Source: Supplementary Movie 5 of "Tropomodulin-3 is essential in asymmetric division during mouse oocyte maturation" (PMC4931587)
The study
The authors take immature, germinal-vesicle (GV) stage oocytes from ICR mice, inject RNA to lower or raise Tmod3, which binds the slow-growing (pointed) ends of actin filaments, and test what it does during maturation in culture.

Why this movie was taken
It is the negative control for a chromatin-tracking experiment; a companion movie shows a Tmod3-knockdown oocyte. The oocyte was injected at the GV stage with RNA encoding H2B-mCherry, which labels chromatin; chromatin position is used to track the spindle, which is not itself labelled. The paper's general control is dsRNA against GFP. Layout, judged from the frames: left, transmitted light (DIC); middle, H2B-mCherry in grey; right, merge with H2B-mCherry in red. The printed clock runs from 0.00 to 11.75 h; its zero point is not defined. Methods state one image every 300 s for 7–8 h, which does not match this clock. The scale bar is unlabelled (20 µm in the related figure).

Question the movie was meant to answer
Where is the chromatin over time in a control oocyte, and does its position change during maturation?

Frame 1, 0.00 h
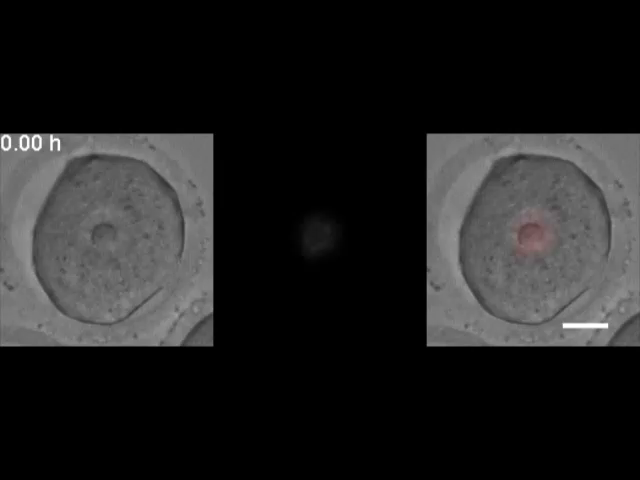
This is a fully grown mouse oocyte inside its zona pellucida, probably still held in prophase of meiosis I. Its germinal vesicle (GV), the large nucleus, appears intact, although its envelope is not resolved: the nucleolus stands out in DIC as a smooth round body close to the cell centre, a slightly paler zone about 24 µm wide surrounds it, and H2B-mCherry stays within that zone as a faint, broad cloud rather than compact chromosomes. The weak signal probably means that the injected RNA has yielded little protein so far, with some histone still free in the nucleoplasm. No polar body is visible.

In mouse oocytes generally, high cAMP holds CDK1 inactive. When that brake lifts, the GV breaks down, chromosomes condense, and microtubules assemble a spindle without centrioles near the centre. A cytoplasmic actin mesh, built by formin-2 and Spire and worked on by myosin, then carries the spindle to the cortex, so that division yields a tiny polar body and a large egg that keeps its stores.

Tmod3 caps actin pointed ends and so could tune that mesh. This control sets the normal path of the chromatin, standing in for the unlabelled spindle. The starting point is near-central, so any later approach to the cortex can be measured from here.

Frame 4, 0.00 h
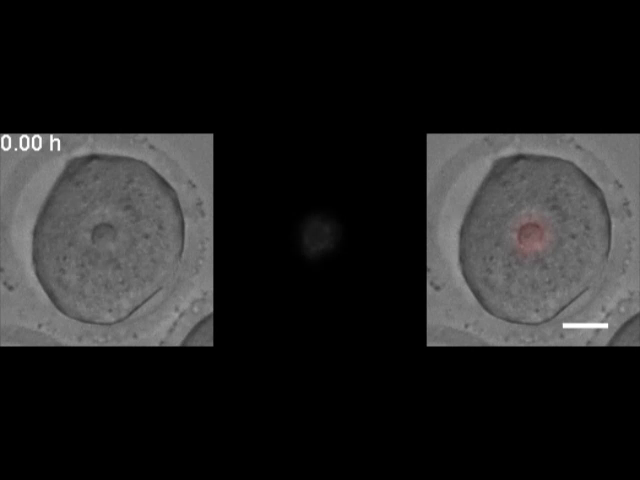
The oocyte is probably still in prophase arrest: the nucleolus keeps its smooth outline near the cell centre, and the faint H2B-mCherry cloud stays around it without resolving into separate chromosomes, as expected of an intact GV. The printed clock has not advanced, so these frames probably repeat a single time point. The slight shifts in the H2B-mCherry haze are no larger than video compression would produce, and do not show chromatin condensing or moving.

This stillness therefore says nothing about how firmly the nucleus is held in place, or how long the arrest lasts. It only confirms the near-central starting position of the chromatin. The first sign that CDK1 has been activated should be loss of the nucleolus and nuclear outline, with H2B-mCherry gathering into compact chromosomes, and neither is visible yet.

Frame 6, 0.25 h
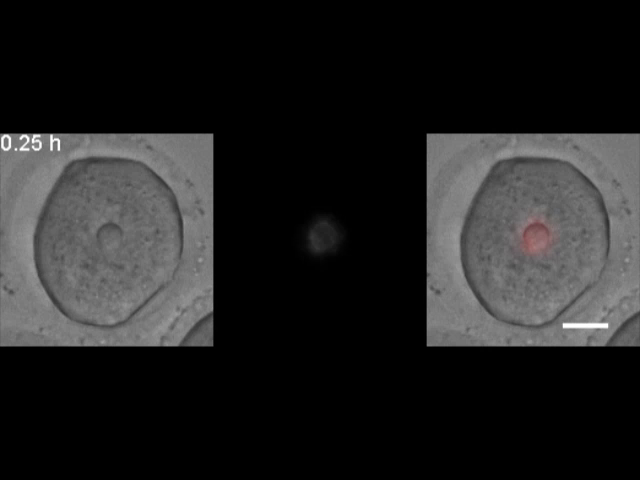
The oocyte still holds its nucleolus, so meiosis has not visibly resumed, but its chromatin now reads as a tighter collar around that body. H2B-mCherry has gone from a diffuse haze to a somewhat brighter, partial ring hugging the nucleolus, strongest along one side. In fully grown mouse oocytes, chromatin often wraps the nucleolus (the "surrounded nucleolus" state), which accompanies transcriptional silencing and competence to mature. This ring fits that state, or the first condensation before GV breakdown. More H2B-mCherry protein, or a sharper focus, as the crisper nucleolar rim suggests, could also produce it.

The nucleolus sits roughly 2–3 µm from its earlier place, taking the bar as 20 µm, but remains near-central. The paler zone around it is still there, which favours a GV that has not yet broken down. The cell outline also altered slightly, so the shift could be nuclear jostling, rotation or refocusing, and is not spindle migration.

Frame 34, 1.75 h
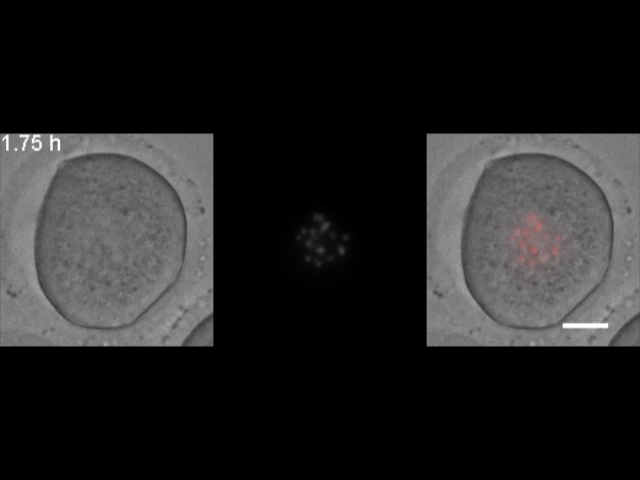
The oocyte has resumed meiosis: its nucleolus vanished between 0.25 and 0.50 h, the usual sign of GV breakdown and CDK1 activation. The chromatin first collapsed into a clump about 10 µm across, then loosened from 0.75 h. By 1.00 h it had resolved into separate bodies, which spread more slowly to about 22 µm by 1.75 h. They are probably condensed bivalents (paired homologues); mouse oocytes have 20, though overlap prevents a firm count.

The bivalents sit around a sparser middle. In other mouse oocyte studies, microtubules form a ball after GV breakdown and chromosomes are driven outward over its surface before the spindle becomes bipolar. That probably explains this spreading, but without a microtubule label, release from the collapsed nucleus or actin forces could contribute.

The group's centre has barely moved, so this is dispersal rather than migration. The earlier collar at 0.25 h now looks more like chromatin on the verge of GV breakdown than stable arrest.

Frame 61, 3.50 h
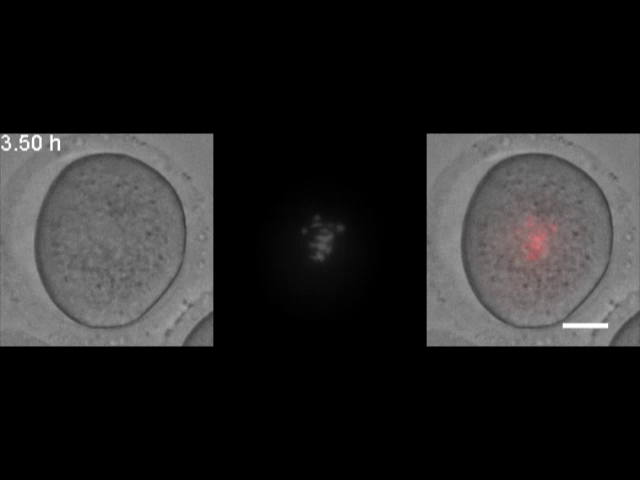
The oocyte is now gathering its bivalents into a prometaphase I arrangement, probably as the spindle becomes bipolar. They stayed scattered until about 2.25 h, began to crowd together by 2.50 h, and formed a slanted band with one outlier at 2.75 h. By 3.50 h most occupy a column about 10 µm wide, with a few stragglers near one end. Several bodies in the column look elongated across it, as expected if opposite poles are pulling homologues apart along that axis while cohesin still holds them together.

The path was not steady: the group looked rounder at 3.25 h, so the forming plate may have turned or tilted relative to the focal plane. It is not yet a clean metaphase plate.

The group's centre remains within a few micrometres of the cell centre, so congression is preceding any visible migration to the cortex. H2B-mCherry haze has also risen in the cytoplasm, probably from continued translation of the injected RNA.

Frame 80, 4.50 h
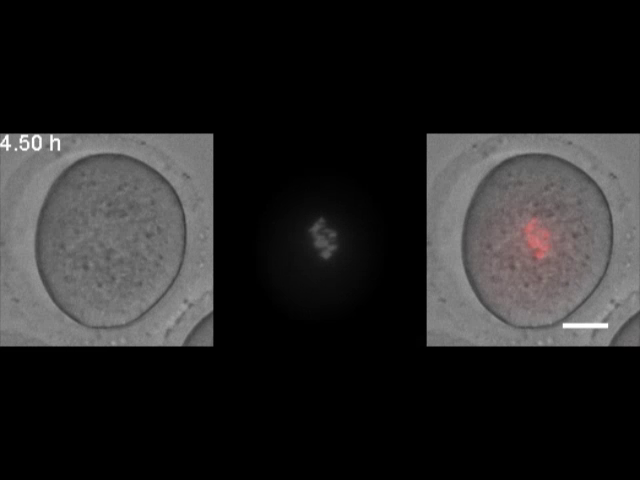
The oocyte has brought its stragglers into the prometaphase group, so nearly all bivalents now share one band about 18 µm long. Only one clear outlier was left by 3.75 h; the band then tilted, and was tightest at 4.00 to 4.25 h, with one small body trailing at the opposite end. By 4.50 h no outlier remains, but the group is broader, with a sparser interior.

That loosening could be a spindle turning so that its equator is seen obliquely. In other mouse oocyte studies, bivalents form a belt around the spindle before reaching the metaphase plate (PMC12457643), and a tilted belt would look open like this. Alternatively, some bivalents have slipped off the equator while incorrect kinetochore attachments are released and remade, which is common during this long prometaphase.

The changing tilt suggests the spindle can still pivot. The group's centre stays within a few micrometres of the cell centre, so there is reorientation but no visible cortical migration.

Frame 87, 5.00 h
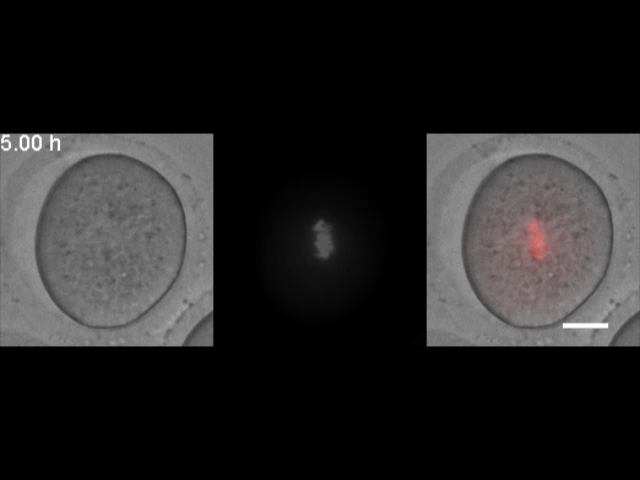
The oocyte is drawing its bivalents into a compact, nearly metaphase I-like plate. The sparse interior of the 4.50 h group had filled by 4.75 h, when many bivalents stretched crosswise with ragged ends, as expected if kinetochore fibres from opposite poles pull on homologues still joined by cohesin. By 5.00 h the band had narrowed from about 11 to 9 µm while staying about 18 µm long. That fits bivalents settling onto the equator, but a tilted belt turning edge-on would also look narrower. Either way, the open arrangement was temporary. One end remains looser, so alignment is probably incomplete.

If the plate is now edge-on, the unseen spindle lies roughly along the oocyte's shorter axis. The chromatin centre stays within about 1–2 µm of the cell centre, so migration is still not detectable.

The cytoplasmic H2B-mCherry haze dropped out for one time point at 4.75 h, which is a display effect, and by 5.00 h had returned slightly stronger than at 4.50 h. Apart from that single image it has climbed steadily, so continued translation of the injected RNA remains the likeliest source.

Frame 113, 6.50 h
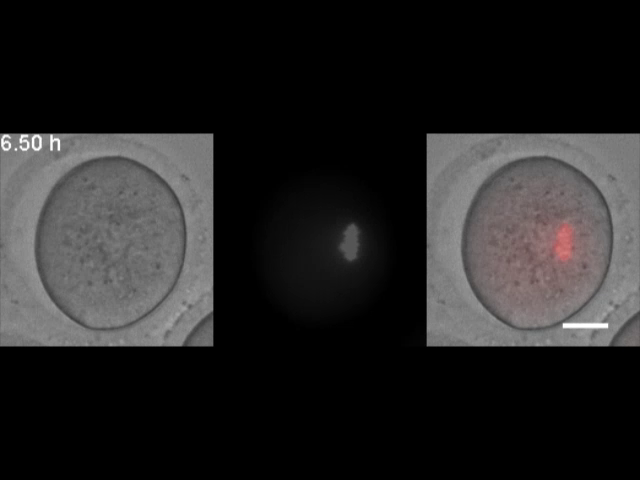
The oocyte has begun carrying its spindle toward the cortex, judged from its chromatin. The plate stayed near-central until about 5.50 h, then moved roughly 11 µm toward one side while the cell outline held still. Its quarter-hour steps lengthened from about 1.5 to 3.4 µm by 6.25 h, and the last step was no longer, so the plate is now travelling at about 0.2 µm per minute. It lies about 21 µm from that cortex instead of 33 µm.

The plate travels broadside, so the unseen spindle is probably moving pole-first along its own axis. In other mouse oocytes, actin that formin-2 nucleates around the spindle starts the movement. One model limits that push to about half a spindle length, roughly 10 µm, and calls on Arp2/3-driven cytoplasmic streaming nearer the cortex (PMC6959240). This plate has covered about that distance. The early acceleration fits growing streaming or stronger pulling on the leading pole, but actin is unlabelled.

The bivalents stay in one narrow, ragged plate despite brief tilting, which favours true alignment over a belt seen edge-on. No anaphase separation is visible, so migration is occurring before homologues part.

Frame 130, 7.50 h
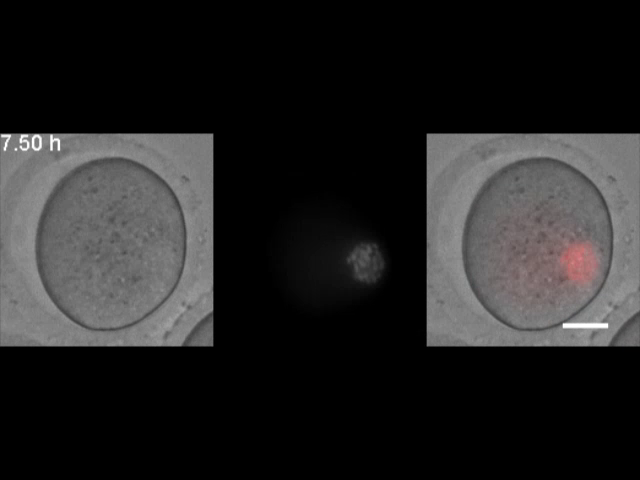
The oocyte has brought its chromatin close to the cortex and has probably started anaphase I, although its plate may instead have turned to face the viewer. The plate kept moving by about 3 µm per quarter hour, but its approach slowed after 7.00 h as its path bent sideways along the cortex. Its centre now lies about 14 µm from the nearest visible cortex.

Between 6.75 and 7.25 h the plate tilted by roughly 20°, so the unseen spindle was probably pivoting. By 7.50 h the compact plate had become a dimmer, speckled disc, widened from about 10 to 15 µm along the presumed spindle axis but hardly longer. Separating homologues would broaden the plate like this: in other mouse oocytes, anaphase I opens with about 12 minutes of poleward dispersal (PMC6168559). Two sets with a gap are not visible, however. A plate seen face-on would also spread its bivalents into a dimmer disc, but the spindle would have to turn nearly 90° within a quarter hour, after turning only about 10° in each of the two before. No polar body bulge is visible, so homologue separation remains unproven.

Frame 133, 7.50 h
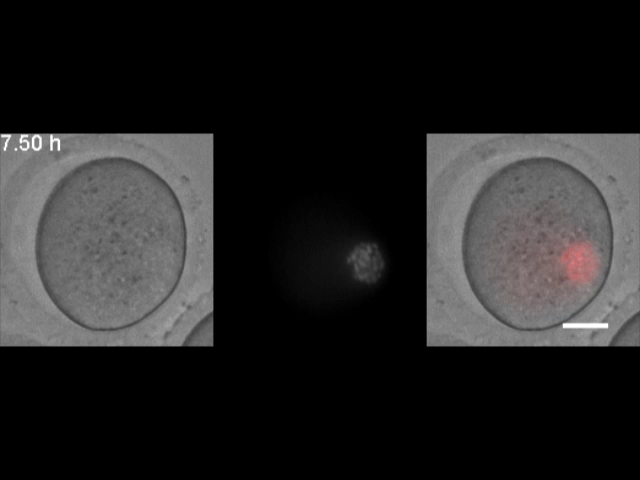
The oocyte shows no new step here: the clock still reads 7.50 h, and its chromatin keeps the same place, outline and speckles, so these frames probably repeat one time point. They cannot show whether the spindle has paused.

The held view does not settle the open question. The chromatin disc is about 16–18 µm across, close to the length of the earlier edge-on plate, and separate bodies fill it without a central gap. A plate turned to face the viewer would look like this. So would early anaphase I, when homologues leave the equator unevenly and have not yet gathered at the poles. The disc has gained width only along the presumed spindle axis, and the spindle had been pivoting slowly, so I lean toward early anaphase. The overlapping bodies cannot be counted well enough to tell 20 bivalents from 40 separated homologues.

If the plate does face the viewer, the unseen spindle points toward or away from the viewer. Its leading pole could then be nearing cortex above or below this plane, making the 14 µm measured to the visible edge an incomplete guide to how close it is.

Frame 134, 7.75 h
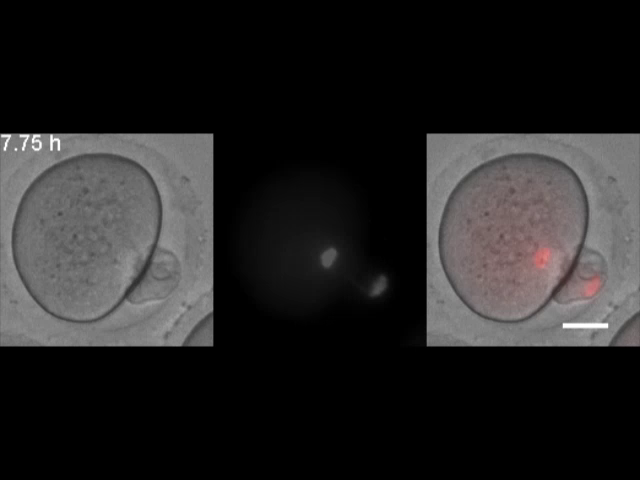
The oocyte has separated its homologues and pushed out its first polar body since 7.50 h. Two compact H2B-mCherry masses, presumably the separated homologue sets, now lie about 25 µm apart, one in the oocyte and one in a new polar body roughly 24 µm wide beside the cortex that the plate had approached. A paler, granule-poor zone between the retained set and the polar body probably marks the spindle midzone, which excludes organelles. A dark cortical boundary separates the cells, but whether abscission is complete cannot be seen. A faint H2B-mCherry strand trails from the polar body's set toward the oocyte; it may be lagging chromatin or label in the neck's cytoplasm.

The retained set is still about 15 µm from this boundary. The oocyte has also shifted by about 10 µm within its zona, as the polar body needs space, and may have rolled.

The two sets lie along nearly the same axis that the 7.25 h plate faced, so no large spindle turn is needed between them. In other mouse oocytes anaphase I takes about 25 minutes and ends in dense polar clusters like these (PMC6168559). The speckled disc at 7.50 h was therefore very probably early anaphase, not a rotated plate.

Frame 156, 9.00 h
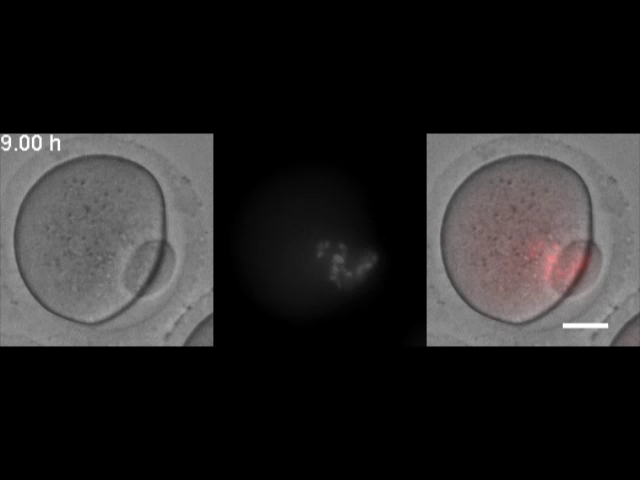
The oocyte has gone from anaphase I into what is probably prometaphase II, with no sign of an interphase nucleus. At 8.00 h the two homologue sets were still compact and roughly parallel, about 28 µm apart. The retained set then rounded, broadened by 8.75 h and abruptly resolved into separate bodies by 9.00 h, presumably dyads (joined sister chromatids). In mouse oocytes generally, CDK1 activity rises again without DNA replication and a new spindle forms, which could drive this release, much as after GV breakdown. Some bodies overlap the polar body, so not all can be assigned to the oocyte.

The polar body has rounded up and now partly overlaps the oocyte in projection. Both outlines persist, which favours rolling of the pair over reabsorption. The sets' approach to about 18 µm by 8.75 h is therefore probably largely foreshortening, and the distance to the visible cortex is unreliable. The pale midzone has faded, consistent with spindle disassembly or this turn, and abscission remains unresolved.

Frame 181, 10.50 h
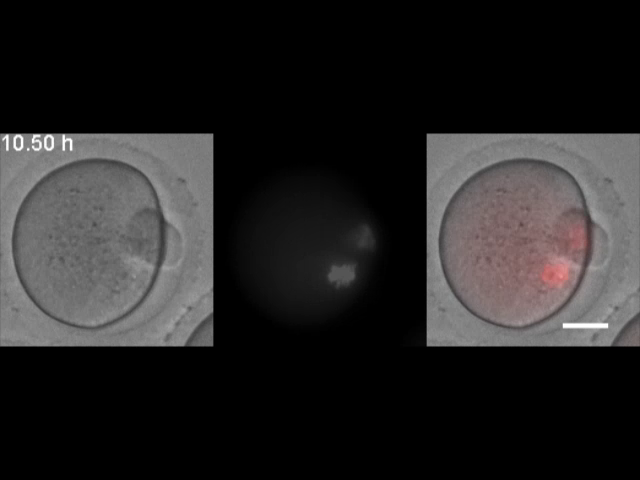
The oocyte has gathered its dyads into what is probably a metaphase II plate. They were still scattered across about 20 µm at 9.25 h, began to clump by 9.50 h and were compact by 9.75 h. Since 10.00 h the group has stayed an oblong about 12–13 by 9–10 µm with a ragged rim, as expected for dyads held at a spindle equator. Congression thus took under an hour, much faster than in meiosis I. The group is wider for its length than the metaphase I plate was, which suggests a plate seen obliquely.

In mouse eggs generally, Emi2 keeps APC/C inactive and holds metaphase II until fertilisation. The stable group fits the start of that arrest but is too brief to prove it.

The polar body has shifted along the cortex relative to the plate, and the two chromatin sets, overlapping at 9.25 h, now lie about 19 µm apart. This supports rolling or sliding. The polar body's chromatin is dimmer and blurred, through defocus or degeneration. The plate sits roughly 12 µm from the visible cortex, so it remains eccentric.

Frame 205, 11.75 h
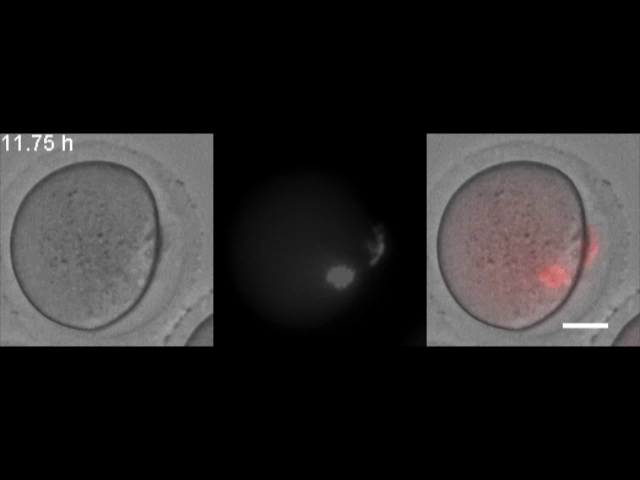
The oocyte is holding what is probably its metaphase II plate, while its first polar body probably collapses. The plate has stayed a compact oblong, about 12–13 by 9–10 µm and about 12 µm from the visible cortex, since 10.00 h. Without any dyad separation in that time, a metaphase II arrest is more likely. Its outline varied by only about 1 µm, too little to show the unseen spindle pivoting.

The polar body's chromatin crept outward from 10.75 h and by 11.75 h lay as a sharp, fragmented crescent just outside the oocyte. The polar body itself spread along the cortex, to about 30 µm by 11.50 h, while its outline was still clear; at 11.75 h only a faint ghost of that outline remains, although the oocyte's edge is still in focus. Mouse first polar bodies often degenerate early, and lysis would fit; rolling could explain the drift, but less readily the lost outline. If it lysed, the intact oocyte suggests that abscission was complete.

This control's chromatin thus moved from the centre toward the cortex before division and has remained eccentric.

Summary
A mouse oocyte divides very unequally because it forms its spindle centrally, then moves it to the cortex; in other studies, cytoplasmic actin and myosin drive that move. This control oocyte lost its nucleolus between 0.25 and 0.50 h, implying germinal vesicle breakdown and CDK1 activation. Its bivalents spread over about 22 µm by 1.75 h, probably on a forming microtubule ball, began congressing by 2.50 h and formed a nearly complete metaphase I plate by 5.00 h. From about 5.50 h the plate moved toward one side. At 7.50 h it loosened into a speckled disc, very probably early anaphase I, and by 7.75 h the oocyte had two chromatin sets and a first polar body, split along the axis the plate had faced at 7.25 h. The retained chromatin scattered by 9.00 h, without a visible nucleus re-forming, and regrouped by 9.75 h into a probable metaphase II plate that lasted to 11.75 h. Meanwhile, the polar body's chromatin fragmented and its outline was lost, probably through degeneration.

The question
The chromatin's position does change. It stays near the cell centre from 0.00 to about 5.50 h, through breakdown, dispersal (1.75 h) and congression. By 6.50 h the plate has moved roughly 11 µm, and by 7.50 h its centre lies about 14 µm from the nearest visible cortex, compared with 33 µm before. After division (7.75 h), the retained set remains eccentric, about 12 µm from the visible cortex at 11.75 h. The movie answers this clearly for this oocyte in projection, but only partly for controls generally. It shows one cell, depth is unseen, rolling blurs later distances, and the clock's zero is undefined. A control in the paper's actin movies extruded its polar body about 9–10 h after breakdown, against just over 7 h here, so timing varies. Spindle movement is inferred. In the companion knockdown movie no polar body appears by 11.75 h, but one oocyte each cannot establish Tmod3's role.

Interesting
First, the chromatin waits about five hours after breakdown, then moves in steps that lengthen until 6.25 h and stay near 3 µm per quarter hour until 7.50 h. Other mouse oocytes have a bipolar spindle at 3–4 h and migrate at 4–7 h (PMC6168559), so this wait is ordinary. It could mean that migration needs a mature spindle or late actin changes, with streaming or cortical pulling adding force. I am fairly sure of the timing, but not the cause. Imaging actin and microtubules together, with acute Arp2/3 or formin inhibition at 5 h, would test it.

Second, the oocyte starts angular, with a flattened side (0.00, 1.75 h); its corners smooth out gradually from about 3 h and are nearly gone by 6.50 h, while it stays about 1.17 times longer than wide. In other mouse oocytes Arp2/3-nucleated actin excludes myosin-II from the cortex and lowers its tension during meiosis I (PMC7125192), which may be related, or contact with the zona may relax. The smoothing is clear; its cause is uncertain. Micropipette aspiration over time, with and without the zona, would separate these.

Third, the polar body's chromatin becomes a fragmented crescent within four hours of extrusion, suggesting early death. Confidence is moderate, as rolling or flattening could mimic it. A membrane label, permeability dye, caspase reporter and z-stacks would test this.

